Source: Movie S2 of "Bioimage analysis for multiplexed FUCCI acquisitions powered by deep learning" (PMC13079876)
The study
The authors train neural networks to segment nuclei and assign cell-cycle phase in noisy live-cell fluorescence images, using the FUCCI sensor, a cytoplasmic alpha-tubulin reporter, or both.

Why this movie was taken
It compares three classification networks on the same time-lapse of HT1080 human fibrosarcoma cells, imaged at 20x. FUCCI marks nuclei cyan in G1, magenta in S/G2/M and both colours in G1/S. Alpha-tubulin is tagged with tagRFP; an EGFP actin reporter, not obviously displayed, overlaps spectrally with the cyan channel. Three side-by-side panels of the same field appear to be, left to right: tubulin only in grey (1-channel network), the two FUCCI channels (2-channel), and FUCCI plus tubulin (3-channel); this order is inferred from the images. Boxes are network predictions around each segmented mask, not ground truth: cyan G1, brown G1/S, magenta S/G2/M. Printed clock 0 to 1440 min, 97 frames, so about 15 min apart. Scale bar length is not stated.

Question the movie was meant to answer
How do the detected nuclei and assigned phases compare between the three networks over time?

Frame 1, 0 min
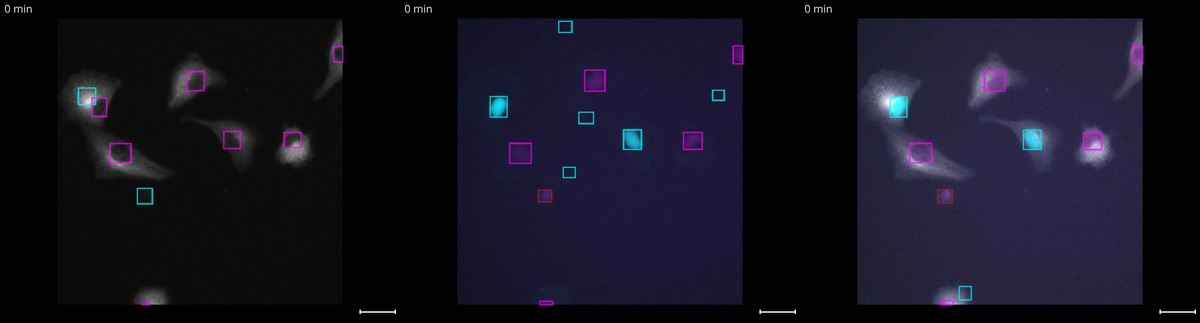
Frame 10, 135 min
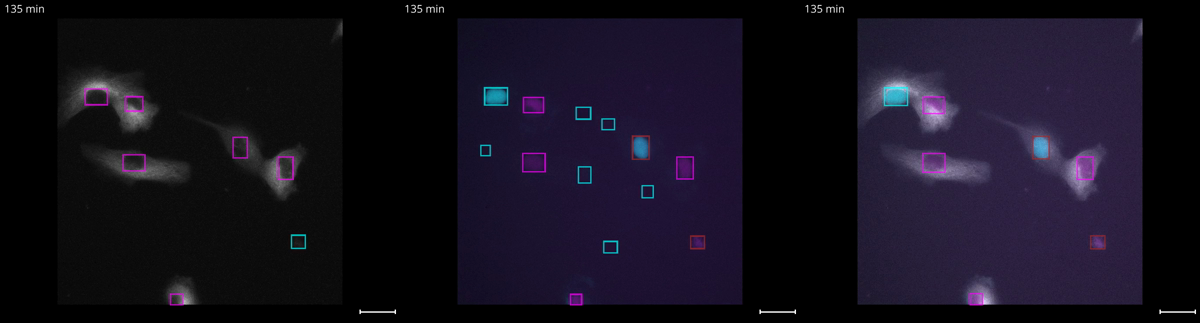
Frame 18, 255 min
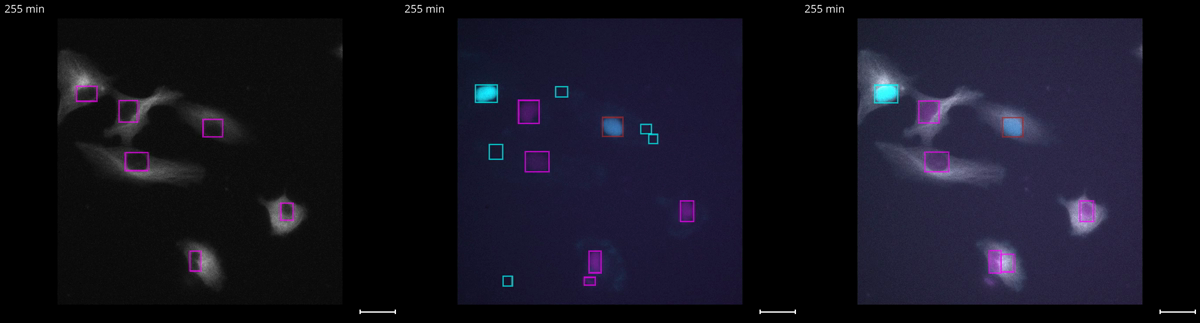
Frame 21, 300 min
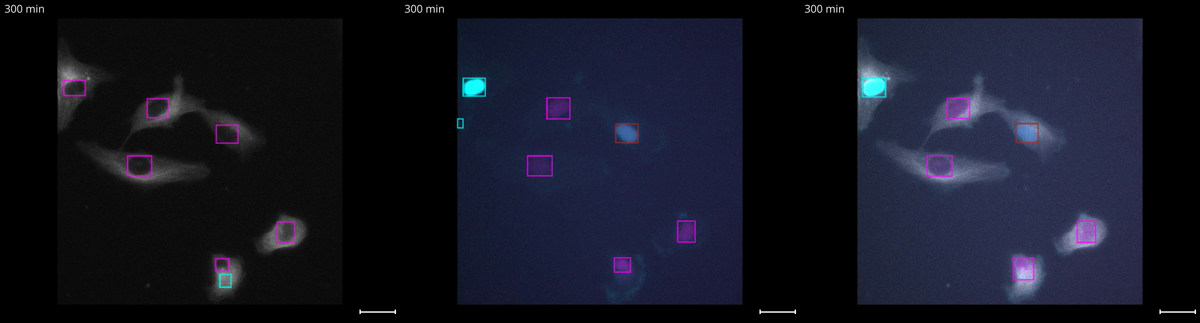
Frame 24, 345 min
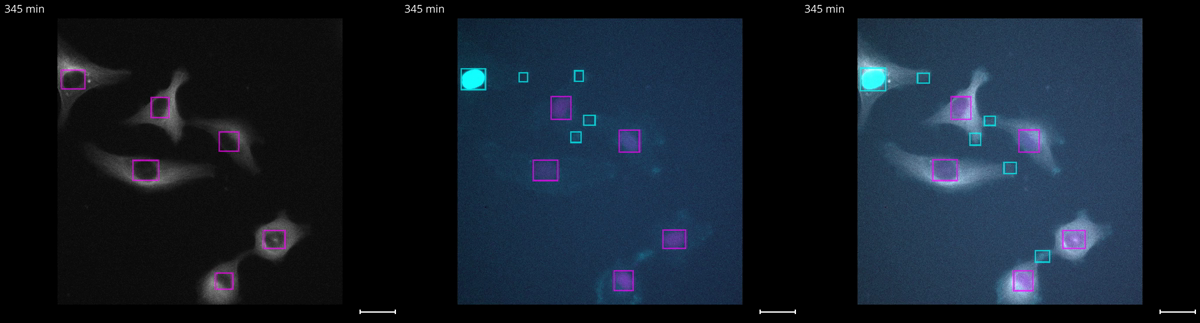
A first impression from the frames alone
G1/S overlap lasts longer in nuclei that start with more Cdt1 reporter. Seen: the overlap between Geminin onset and loss of G1 reporter is about 5 h or more in the brightest nucleus (spread cell, about 700-750 to 1050 min), about 4 h in the bright central nucleus (105-345 min), intermediate in the lagging upper sister, and roughly 1-2 h in the dim older daughters. Established: FUCCI calls G1/S while both fragments remain above detection. Inference: the called G1/S duration may partly measure how much Cdt1 fragment built up during a long G1, instead of a real delay in S-phase entry. A simple decay would add only the time needed to cross threshold, whereas the lagging sister's held or rising signal points to delayed destruction. The two explanations may apply to different cells.

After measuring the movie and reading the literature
Brighter G1 nuclei keep both markers longer
In one field of cancer cells, the 4 of 10 nuclei with the most G1 marker carried both cell-cycle colours for about 2 to 5.5 hours, against 0.5 to 1.6 hours in the 6 dim nuclei; why is untested.

Not testable here: when S phase starts (no PCNA or EdU), how long the two brightest nuclei had been in G1, and whether the result holds in another field. The cause is therefore open.

FUCCI marks G1 with a Cdt1 fragment and S/G2/M with a Geminin fragment. The time with both visible is read as G1/S. The first reader proposed that it lasts longer in nuclei that start with more Cdt1 fragment.

Movie S2 is rescaled at every frame, and its brightest nucleus is clipped for about 8 hours. Movie S3 shows the same cells on a steady background. I tracked ten nuclei, corrected S2 by its background and checked against S3. The check is good for cyan and poorer for magenta, whose drift shortens the central cell's overlap if it does anything.

After correction, all 4 brighter nuclei have longer overlap (5.5, 4.1, 3.5, 2.1 h) than all 6 dim ones (0.5-1.6 h). The correlation is 0.71 for ten nuclei and 0.82 for seven sister-averaged groups, and holds over nine threshold pairs. The dim six show no positive trend, so this is a split carried by four nuclei from three families. Cyan bleed is excluded: about 11 h of saturated cyan gave no magenta.

Extra reporter taking longer to cross threshold explains part. Half-loss of each nucleus's own peak needs no Cdt1 threshold, yet comes at 1.6-4.0 h in 4 of 4 bright nuclei and 0.3-1.1 h in 6 of 6 dim ones. Dim-cell kinetics predict under 2 h for each bright nucleus; only for the dimmest of the four is the gap small. Loss rate grows as level to the 0.6, as partly saturated destruction would give.

Against a general delayed start: only 2 of 4 bright nuclei hold long before 15% loss (2.7, 1.6 h). The central nucleus begins at 0.5 h, like dim D1, and the delay correlation is not significant (p 0.11; 0.22 by group). Half-loss by group is p 0.07. The lagging sister's rise was partly display gain. S3 agrees for 4 of 5 nuclei; A2 is unusable. Network calls do not follow the reporters in the spread nucleus.

The paper plots reference curves and labels the spread cell G1-arrested, but does not relate overlap to level. Build-up of the reporter in long G1/G0 is known (PMC3774768); early Geminin signal on leaving quiescence is known (PMC12488482). What is left is the measured link in ten nuclei of one field.

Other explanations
1. Pure threshold crossing (same fractional decay): gives part of the overlap, but under-predicts all 4 bright nuclei and does not move half-loss. As sole cause 0.1.
2. Partly saturated degradation: fits the level^0.6 rate and the central nucleus's early shallow loss; does not by itself explain 1.6-2.7 h before 15% loss in the spread nucleus and lagging sister. 0.35.
3. Geminin fragment stabilised early, before S phase, after a long G1, with Cdt1 loss on time: fits because overlap is counted from Geminin onset. Geminin at +1.5 h does not correlate with peak Cdt1 (rho -0.15), which neither supports nor excludes it. 0.25.
4. Late S-phase entry: cannot be separated from 3 without PCNA. 0.25.
5. Display artefact: frame-wise gain distorts raw curves and made the lagging sister seem to rise; the bright/dim split survives correction. 0.05.
6. Cyan bleed into magenta: excluded by ~11 h of saturated cyan without magenta.
7. Heritable expression level: not tested directly. F1 and F2 appear where the central cell divided (frames 55-66) and look like its daughters; if so, a bright slow mother gave dim fast daughters, which argues against it. The parentage is by position only.

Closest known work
Nearest opened: PMC3774768 (passages). Cdt1(30/120) reporter keeps building up after cell-cycle exit, so bright means G0, and signal may scale with phase length. Same: brightness follows long G1/G0. Differs: mouse immune cells, flow cytometry; no overlap or decay timing in the passages read.
PMC12488482 (passages opened): a geminin-based sensor rises transiently hours before G1/S on leaving quiescence. Same: Geminin signal can precede S phase. Differs: a pulse that falls again, in starved cells; here it rises steadily.
PMC7576148 (passages opened): APC/C-CDH1 is inactivated early when cells enter the cycle without CDK4/6. Differs: drug treatment, no level-overlap relation in the passages read.
Seen only as search results, not opened: PMC7473519, PMC5757913, PMC11219882.
Left as new: only the measured link, in 10 nuclei, between starting Cdt1 reporter and two-colour time and half-loss. Eight searches found no paper plotting it; the search covers titles and abstracts only.

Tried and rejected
Pixelwise calibration of S2 onto S3 failed (unstable slopes, r down to 0.02); replaced by the background proxy, itself imperfect for magenta (73 to 46). S3 traces of dim nuclei are corrupted by outlines and text, giving the impossible A2 value. S2 cyan is excluded where clipped, and the spread nucleus is cut by the frame edge around frames 49-54, so its peak comes from after about 13 h. Automated box-colour reading is incomplete, so called durations were not correlated with level. The 15%-loss delay did not reach significance. S4 not quantified. Not run: PCNA, raw data, permutation by family, HaCaT traces.

